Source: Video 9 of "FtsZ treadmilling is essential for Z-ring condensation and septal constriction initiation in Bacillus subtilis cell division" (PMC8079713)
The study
The authors image the cytoskeletal protein FtsZ, which forms a ring (Z-ring) at mid-cell, in live Bacillus subtilis, and use rapid drug treatment to ask what the treadmilling of FtsZ filaments does at each stage of division.

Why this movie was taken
It belongs to a set in which division inhibitors are washed over cells during imaging; here only DMSO, the solvent of the inhibitor PC190723, is added. Cells (strain SH130, FtsZ-GFP from the native locus, no flagella) stand upright in PDMS microholes in a flow chamber, so the division site is seen end-on. Grey level is FtsZ-GFP fluorescence. There are two panels, apparently two different septa (not stated). Imaging was at 1 frame/s. The printed clock, read as min:s, runs from -01:03 to 02:46; zero is presumably the arrival of the DMSO medium, and a "+DMSO" label is present in the last frame. Focus may be lost briefly during fluid exchange. The scale bar length is not given for this movie.

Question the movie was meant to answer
Does adding the solvent alone change how FtsZ moves around the ring?

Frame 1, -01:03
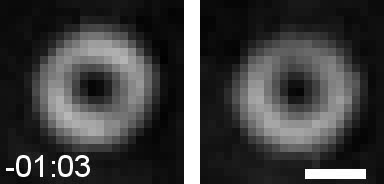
Each of these two *Bacillus subtilis* cells has gathered FtsZ into a ring at its division site, seen end-on because the cell stands upright. FtsZ is a tubulin relative that polymerises with GTP into short filaments, which FtsA and other anchors tether to the inner face of the membrane. From other work, GTP hydrolysis makes the filaments treadmill: subunits join one end and leave the other, so a filament travels around the circumference while each subunit within it stays put. That motion helps condense scattered filaments into a compact Z-ring and start constriction, as septal wall synthesis builds inward. PC190723 stabilises FtsZ polymers and stops treadmilling; here only its solvent will arrive, testing whether DMSO or the medium exchange disturbs the motion by itself.

About a minute before that, FtsZ-GFP encircles both cells without an obvious gap, around a dark centre where little FtsZ lies. Filament density is uneven: one ring has two denser arcs on roughly opposite sides, the other a broad dense arc facing a sparser stretch. These arcs are probably clusters of many overlapping filaments, since single ones cannot be resolved. One frame cannot show treadmilling, or whether either septum is constricting; shifts of these arcs around the ring will be the evidence for movement.

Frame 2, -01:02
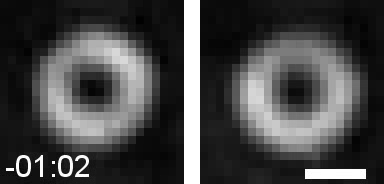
Both Z-rings keep the same organisation over this second: the denser FtsZ arcs stay in nearly the same places, and the sparse stretch of the second ring is still sparse. That is expected even if the filaments are treadmilling. In other *B. subtilis* work, they travel at tens of nanometres per second, so one step covers only about a hundredth of the circumference, too little to resolve here.

FtsZ-GFP signal rises around both rings together, most clearly on one flank of the second ring and along one arc of the first. Recruiting that much FtsZ to two separate septa within a second is unlikely, so a change in focus or illumination is the likelier cause. The uneven part of the rise could include local filament turnover, but a single step cannot separate that from noise. DMSO has not yet arrived, so this is baseline behaviour.

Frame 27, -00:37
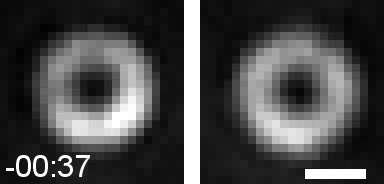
FtsZ in both Z-rings is redistributing around the division site before DMSO arrives, as expected of treadmilling. In the first cell, the denser arc opposite the initially brightest one gains FtsZ and advances about a ninth of the circumference from -00:54 to -00:44. For a cell about 0.8 µm wide that is near 30 nm/s, within the 15 to 50 nm/s known for FtsZ (PMC11473364). A much denser patch then flares about a sixth of the circumference further on at -00:40 to -00:38, while the first arc stays behind it. That is too fast for travel, so this patch is more likely local brightening. The other arc appears to spread the opposite way around the ring toward the same place, so oppositely directed filament groups may overlap there. Local assembly could also contribute, and a few blurred clusters cannot settle this.

In the second cell, the flank cluster creeps along the ring, then thins out, while FtsZ density peaks elsewhere and the once-sparse stretch partly fills. Because gains and losses occur in different parts of the same ring, focus or illumination alone is a poor explanation. Neither ring visibly narrows, but 25 seconds is too short to judge constriction.

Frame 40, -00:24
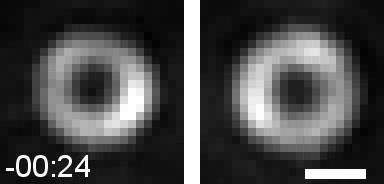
FtsZ filaments in the second cell are treadmilling in both directions around the same division site, still before DMSO. One dense cluster travels about a sixth of the circumference, while a fainter one on the opposite flank moves about a seventh of the way round in the opposite sense, brightening as it goes. For a cell about 0.8 µm wide, both move at roughly 30 to 40 nm/s. Opposed travel rules out rotation or drift of the whole cell and fits filaments of either polarity sharing one ring. FtsZ thins out behind the dense cluster, as expected if subunits leave trailing ends while others join leading ends.

In the first cell, the dense patch shifts more slowly, and the neighbouring arc behind it fades, perhaps by merging into it or by disassembly. Crossing of opposed groups there remains a guess. Both rings keep their diameter, so filament motion is not accompanied by visible constriction on this timescale.

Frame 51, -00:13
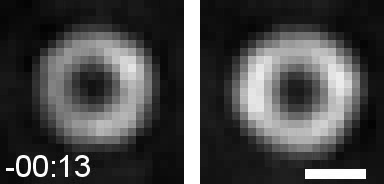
FtsZ clusters keep travelling around both division sites, so the baseline still shows treadmilling about 13 s before DMSO. In the first cell, the dense cluster moves roughly an eighth of the circumference. It loses much of its FtsZ midway, then gathers into a smaller, fainter patch. A weaker arc stays behind near its starting side, so the cell has not simply rotated. The split fits filament groups of opposite polarity separating after overlap, though partial disassembly would look similar.

In the second cell, the fainter cluster that had been travelling against the dense one spreads out from about -00:18, and a compact patch sharpens by -00:15 about a sixth of the way round, back in the direction it had come from. A treadmilling filament is not expected to reverse, so this patch probably belongs to another, oppositely directed group or to newly assembled filaments. The opposite flank cluster shifts much less, by about a twentieth of the circumference, and spreads out, probably as its filaments disperse or turn over. Assuming a cell about 0.8 µm wide, the first cell's cluster travels at roughly 30 nm/s. Dimming in the first ring is not matched by the second, making bleaching or lamp changes unlikely causes. Neither ring narrows.

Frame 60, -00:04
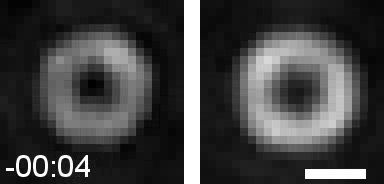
Treadmilling continues in both division sites right up to the medium switch, so the baseline ends with FtsZ still moving. In the second cell, two clusters on opposite flanks now travel in the same sense. One holds its place until about -00:09, then shifts roughly a tenth of the circumference and sharpens. The other moves a similar distance by about -00:07, then spreads into a diffuse arc. A third patch between them appears briefly and fades without following, so whole-cell rotation is a poor explanation. Assuming a typical cell width, the moving clusters average about 30 nm/s, like the earlier ones.

In the first cell, the dense patch creeps a little less far in the opposite sense, while the arc behind it loses its FtsZ and evens out, probably because its filaments disassemble or disperse. The dimming of the whole ring is less informative: it partly recovers at -00:05 and drops again within a second, so focus probably contributes. Neither ring narrows.

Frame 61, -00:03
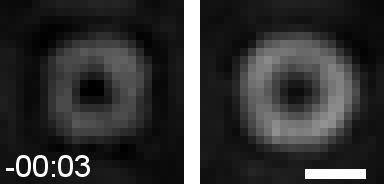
Neither Z-ring visibly reorganises over this second. FtsZ-GFP signal falls by roughly a third to nearly a half around both division sites at once, but in the second cell the denser FtsZ arcs keep their places along the circumference. Sudden depolymerisation is a poor explanation: FtsZ subunits in *B. subtilis* rings are known to exchange over several seconds, and two separate cells would have to lose filaments in step. Released FtsZ-GFP should also spread into the cytoplasm, yet the ring centres get darker rather than brighter.

A focus shift as the fluid exchange begins is the likelier cause, although an illumination change could look similar. The dense patch in the first cell fades more than the rest of its ring, but with so little signal left, local filament loss cannot be separated from noise. Ring diameter is essentially unchanged, so nothing suggests constriction. This frame therefore says little about treadmilling; the test is whether the clusters resume travelling once the signal returns.

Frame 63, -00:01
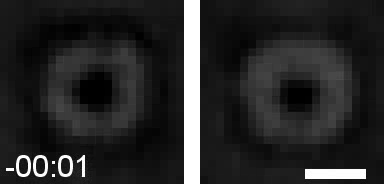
Both Z-rings persist as closed rings around the division site while the FtsZ-GFP signal keeps falling, so this interval shows no clear biological response. The second cell's ring loses more than half of its remaining signal over two seconds, in two steps. Its denser flank is still in place at -00:02, then barely stands out at -00:01. The first cell's ring dims mostly in the first second and then falls more slowly, with faint arcs too weak to follow as travelling filament clusters.

Disassembly still explains this poorly: FtsZ would have to leave both rings within seconds, yet neither ring opens a gap and no FtsZ-GFP builds up in the dark centres. A focus shift during fluid exchange remains likely. The rings do not obviously blur, so reduced illumination stays possible, but a shared lamp change should dim both rings by the same fraction, and they lose different fractions in each second. The evening-out of the second ring probably reflects lost contrast, although some redistribution is possible. Neither ring measurably narrows, and treadmilling cannot be judged until signal returns.

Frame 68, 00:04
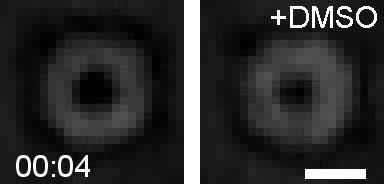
Both Z-rings come through the medium switch intact, and their FtsZ begins to show uneven density again as DMSO arrives. At 00:00 the first cell's ring nearly vanishes while the second only dims, yet a second later both are back as closed rings. Rebuilding a whole ring in one second is implausible for FtsZ turnover, so the filaments were probably there throughout. The unequal dips also favour a focus shift, with the two septa at different depths, over reduced illumination.

In the first cell, two neighbouring FtsZ patches stand out at 00:02, then the arc between them fills and one side stays denser. In the second, one arc is denser first, and by 00:04 FtsZ also stands out along the adjoining flank and opposite it. Treadmilling could contribute, but at baseline speed clusters would move only about a twentieth of the circumference in this time, and focus is still recovering. The second ring looks slightly smaller while it is dim, which poor focus could produce and which is too fast for constriction. A solvent effect on treadmilling cannot yet be judged.

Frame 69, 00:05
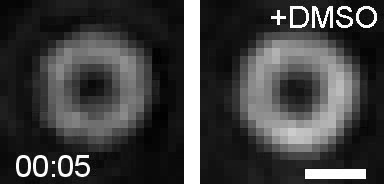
Both cells still hold complete Z-rings just after DMSO arrives, with FtsZ spread around the whole division site. FtsZ-GFP signal rises two- to threefold in both rings within a second, and the centres stay dark. FtsZ is unlikely to be recruited that fast in two cells at once, so this is most likely focus returning to filaments that were there all along.

In the second cell, the densest FtsZ arc now lies in a stretch that looked sparse a second ago, while the adjoining flank stays dense. In the first cell, the denser side seen at 00:04 no longer stands out from an almost even ring. At baseline speed a cluster would cover only about a hundredth of the circumference in this time, so treadmilling cannot explain these changes; the uneven density seen while the rings were dim was probably distorted by poor focus and weak signal. The second ring regains its full diameter in the same second, so its smaller outline while dim was not constriction. The signal is still recovering, so whether clusters travel in DMSO has to be judged from later frames.

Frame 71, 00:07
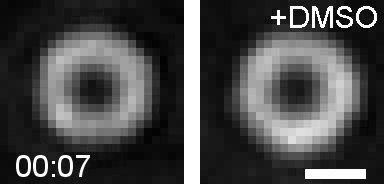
Both division sites keep complete Z-rings, and FtsZ shows no resolvable travel in the first seconds of DMSO. In the second cell, the dense arc and its adjoining flank hold their places from 00:05 to 00:07 while the signal rises only slightly. That is what either treadmilling or stalled filaments would look like, since at baseline speed a cluster would cover only about a fiftieth of the circumference.

In the first cell, FtsZ-GFP signal rises around the whole ring, mostly in the last second, and a compact dense patch emerges with weaker ones elsewhere. The ring-wide rise is probably focus still recovering, later than in the second cell. The patch is probably a filament cluster becoming visible again, though some local assembly is possible. Neither ring narrows.

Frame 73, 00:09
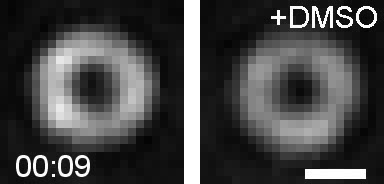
Both cells keep closed Z-rings, but FtsZ-GFP signal now changes in opposite directions: it rises in the first cell and falls by roughly a quarter in the second, mostly in the last second. A shared illumination change cannot do this, and losing that much FtsZ in a second is faster than its known turnover, with subunits staying about 8 s (PMC11473364). The likelier cause is focus still settling on two septa at different depths.

In the first cell, the compact FtsZ patch holds its place while a second patch brightens on the same side and an arc opposite strengthens. These are probably filament clusters coming into view, with some local assembly possible. In the second, the dense arc also stays put, but the adjoining flank fades somewhat more than the rest, perhaps through filament turnover. Two seconds is too short to resolve travel at baseline speed, so this is not evidence that DMSO stalls treadmilling. Neither ring clearly narrows.

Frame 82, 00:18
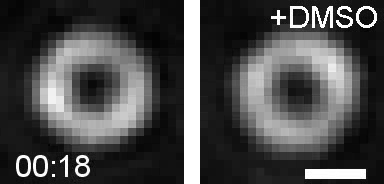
FtsZ redistributes around both division sites in DMSO at a pace that fits continued treadmilling, the first sign that solvent alone does not stall it. In the first cell, the two dense patches on one side give way to a broad, even arc by 00:13, then to a single compact cluster between their starting places. Two oppositely moving filament groups may have converged. The larger implied shift, about a seventh of the circumference, would be roughly 40 nm/s for a typical cell width, close to baseline, though dispersal and local reassembly could look similar. The arc opposite shifts less, about a sixteenth.

In the second cell, signal recovers by 00:11, supporting the focus explanation. One flank cluster stays dense and creeps about an eighteenth of the circumference, near 15 nm/s, slower than most baseline clusters. The arc opposite it creeps a similar short way in the same sense. The third arc fades after 00:13 as the flanks stay dense, which suggests local disassembly or dispersal of its filaments. Neither ring clearly narrows.

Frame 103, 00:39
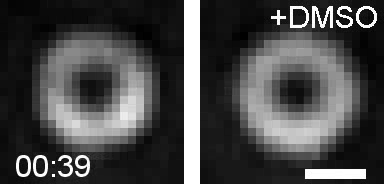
FtsZ keeps treadmilling around both division sites well into the DMSO exposure, stronger evidence than the first hint at 00:18 that solvent alone does not stall it. The second cell shows it best. Its former flank cluster fades by 00:25, partly in a ring-wide dimming that may be focus. A dense FtsZ arc then builds next to a weak patch and moves about an eighth of the circumference from 00:29 to 00:39, leaving a sparser trailing side. For a cell about 0.8 µm wide that is roughly 30 nm/s, within the baseline range.

In the first cell, one cluster spreads and thins after 00:25, and a patch reappears about an eighth of the way round; this could be the same filaments or newly assembled ones. Another cluster creeps in the same sense, more slowly, and pauses near the end. Their unequal changes in density argue against simple cell rotation. Slower travel here is within the variation already seen before DMSO, and neither ring visibly narrows.

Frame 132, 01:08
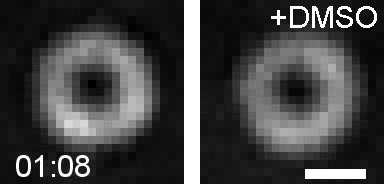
FtsZ keeps redistributing around the first cell's division site more than a minute into DMSO, so the solvent has not frozen its filaments. From 00:39 to 00:49 one cluster travels about a twelfth of the circumference, roughly 25 nm/s for a cell about 0.8 µm wide. Its neighbour fades by 00:45, and a patch brightens by 00:48 about a ninth of the circumference further in the same sense. Because FtsZ stays sparse where the neighbour had been, that patch may be new assembly rather than travel. By 00:53 it gains FtsZ, then both clusters shift back the other way, more slowly, as it thins by 01:03 and a compact patch forms between their earlier positions. A treadmilling filament is not expected to reverse, so an oppositely directed group has probably become dominant. Slight cell rotation could contribute, but would not explain these density changes.

The second cell is less clear: its densest arc wavers with little net travel. A weak patch on one flank appears and fades, while another on the opposite flank appears by 00:49 and persists. Opposed groups or local turnover might hold the arc there, but local stalling cannot be excluded. Its ring dims overall, perhaps from bleaching or focus. Neither ring visibly narrows.

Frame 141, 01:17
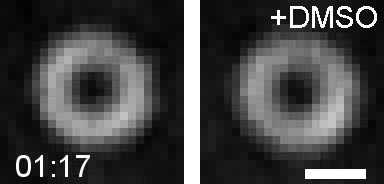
FtsZ filaments in both cells are still turning over well past a minute into DMSO, which weakens the possibility of local stalling that I left open for the second cell. There, the formerly densest arc and the flank patch flatten by about 01:11 to 01:14. FtsZ gathers in the stretch between them, forming a dense patch by 01:17, while another patch appears on the far flank by 01:14 and persists, creeping only slightly. The new patch may be where opposed filament groups converge. However, FtsZ is already rising there by 01:11, too soon for either arc to have covered the whole distance at baseline speed, so local assembly probably contributes.

In the first cell, the compact cluster stays in place until 01:11, then loses density and spreads into the adjoining arc over about six seconds, a time that fits known FtsZ exchange. The opposite flank thins and partly refills, and the ring ends more even. This looks more like dispersal than clear directional travel. Neither ring visibly narrows.

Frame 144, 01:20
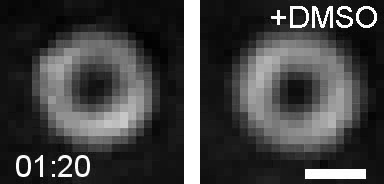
FtsZ in the first cell becomes uneven again, as expected of filaments that keep exchanging subunits in DMSO. The nearly even ring of 01:17 gives way to a dense patch, with a smaller one across the ring, while the adjoining stretches thin. The main patch seems to shift along the ring between 01:18 and 01:20, but this would need roughly 100 nm/s for a typical cell width, well above baseline, and it ends where FtsZ was already dense at 01:17. Local assembly or unresolved filament groups brightening in turn are likelier than one travelling cluster.

The second cell's ring dims by about a quarter to a third at 01:18 and 01:19, then recovers by 01:20, while the first dips by only about an eighth. FtsZ turnover is too slow for that, and the shared timing with unequal depth fits a brief focus shift. The second cell's dense patch returns in nearly the same place but weaker, and the opposite flank strengthens; some turnover is possible, but uneven refocusing could do the same. Neither ring narrows, and three seconds add little about treadmilling speed.

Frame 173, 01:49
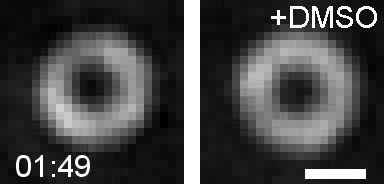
FtsZ filaments still redistribute around both division sites after more than a minute and a half in DMSO, and the first cell again shows opposed movement. Its smaller cluster creeps about a ninth of the circumference from 01:20 to about 01:38, or roughly 15 nm/s for a cell about 0.8 µm wide. The main patch holds its place until about 01:34, then thins and appears to shift the opposite way, so whole-cell rotation cannot explain both. The stretch between them fills by 01:44 and sharpens into a dense patch by 01:49, probably where opposed filament groups converge, with some local assembly. FtsZ also builds up on the far flank by 01:49.

In the second cell, one dense arc creeps about a tenth of the circumference by 01:38, near 15 nm/s, and flattens. The arc across the ring sharpens into a flank cluster by about 01:40, then creeps a short way in the opposite sense and spreads by 01:49. This suggests turnover with slower net travel. The slower pace could reflect overlapping opposed filaments, though mild slowing by DMSO cannot be excluded from two rings. Neither ring visibly narrows.

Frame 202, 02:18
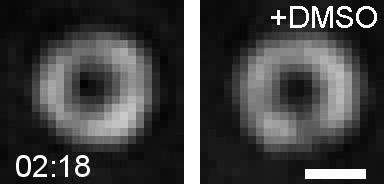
FtsZ in the second cell treadmills at near-baseline speed more than two minutes into DMSO, the clearest directional travel since the solvent arrived. One cluster moves about a fifth to a quarter of the circumference from 01:49 to 02:13, roughly 25 nm/s for a cell about 0.8 µm wide, then spreads, leaving a sparse stretch behind it. An opposite cluster travels the same way from 01:54 to 02:03, then fades by 02:08 as the ring dims overall, perhaps partly through focus. One filament direction probably dominates this ring for now.

In the first cell, the dense patch holds until about 01:59, then disperses into an almost even ring by 02:03. A new dense patch rises by 02:06 nearly a fifth of the circumference away. Covering that distance in about seven seconds would need some 70 nm/s, above baseline, and FtsZ falls at one place while it rises at the other, so disassembly and local reassembly are likelier than one travelling cluster. The far-flank cluster advances about a ninth of the circumference in the same sense, while a weaker patch stays put from 02:08, arguing against simple cell rotation. The second cell's travel weakens the mild DMSO slowing I left open at 01:49. Neither ring visibly narrows.

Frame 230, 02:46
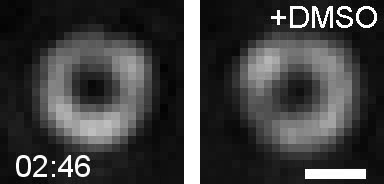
FtsZ still treadmills in both cells at the end of the movie, almost three minutes into DMSO, so the solvent alone does not stop it. In the first cell, the flank cluster gains FtsZ by 02:23, then sharpens and travels about a fifth of the circumference by 02:37, or 30 to 35 nm/s for a cell about 0.8 µm wide, as fast as before DMSO. It then stays nearly put and spreads, while the formerly densest patch fades and its weak remnant creeps on in the same sense. This uneven motion is hard to explain by cell rotation alone.

In the second cell, FtsZ builds into a new flank cluster by 02:37, perhaps from the dispersed neighbouring patch. It moves about a thirteenth of the circumference by 02:46, a little over 20 nm/s, leaving a sparse stretch behind, as expected when trailing ends lose subunits. The opposite arc appears to advance the same way from 02:27, but fades midway.

Neither ring visibly narrows. Effects of PC190723 in companion movies are therefore unlikely to come from solvent or fluid exchange, though two rings cannot exclude small speed changes.

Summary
In each *Bacillus subtilis* cell, GTP-dependent FtsZ filaments anchored to the inner membrane face form a ring at the division site. From other work, treadmilling moves each filament around the circumference at 15 to 50 nm/s as subunits join one end and leave the other, each staying about 8 s (PMC11473364). Here single filaments are unresolved, so moving FtsZ-GFP clusters stand in for filament groups. From -01:03 to -00:04, clearly travelling clusters moved at roughly 30 to 40 nm/s, assuming a cell about 0.8 µm wide, sometimes in opposite senses within one ring; others crept more slowly. From about -00:03 to 00:11, both rings dimmed and recovered too fast for FtsZ turnover, probably through focus changes during fluid exchange, and stayed closed apart from one near-total signal loss in the first cell at 00:00. Redistribution was visible again by 00:18, and directional travel was clearer from 00:29 to 00:39. Clusters then travelled, lingered, dispersed and re-formed until 02:46. Neither ring lastingly narrowed, but under four minutes is short for judging constriction.

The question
The movie answers partly. It clearly shows that DMSO does not stop FtsZ moving: clusters in the second cell travel from 00:29 to 00:39 and 01:49 to 02:13, and one in the first cell travels from about 02:23 to 02:37, at roughly 25 to 35 nm/s, overlapping baseline. Uneven changes within each ring argue against whole-cell rotation as the sole cause. PC190723 is known to arrest treadmilling within seconds (PMC10994842), and the companion PC190723 movie shows what that looks like. FtsZ patterns 20 s apart hardly correlate there before the drug (0.06 or less in four rings) but stay alike in the first minute after it (0.57 to 0.92). With DMSO the same correlation is 0.45 and -0.01 before the switch and 0.10 and 0.20 in the last minute. It cannot exclude a small or brief change: in the first minute the values were higher (0.62 and 0.27), some clusters were slower (about 15 nm/s, 01:20 to 01:40), focus obscures the first seconds, cell widths are assumed, and only two rings are shown. Kymographs from many rings would settle that.

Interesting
First, FtsZ clusters move in opposite senses within one ring, and dense patches form between them (-00:37, 01:49). Opposed filaments may overlap or bundle there. I am fairly sure of opposed travel, less so of convergence; super-resolution imaging with sparse single-molecule labelling could test it.

Second, FtsZ returns to similar places. One side of the first ring is dense at -01:03, 00:07, 01:08 and 02:46, and the sparsest stretch averages only about three-fifths of the densest both before and after DMSO. Local anchors or septal geometry might favour assembly there, but chance or tilt could explain it. Confidence is low; mapping density over longer movies, with FtsA or a synthesis enzyme co-labelled, would help.

Third, not all redistribution is travel. Some patches fade while others brighten elsewhere faster than treadmilling could carry them, as in the first cell at -00:39 and from 01:59 to 02:06, and others linger before or after moving. Filament groups probably disassemble and reassemble locally as well as treadmill. I am moderately sure of the uneven pace, unsure of its cause; faster imaging with single-subunit lifetimes could separate pausing from local reassembly.

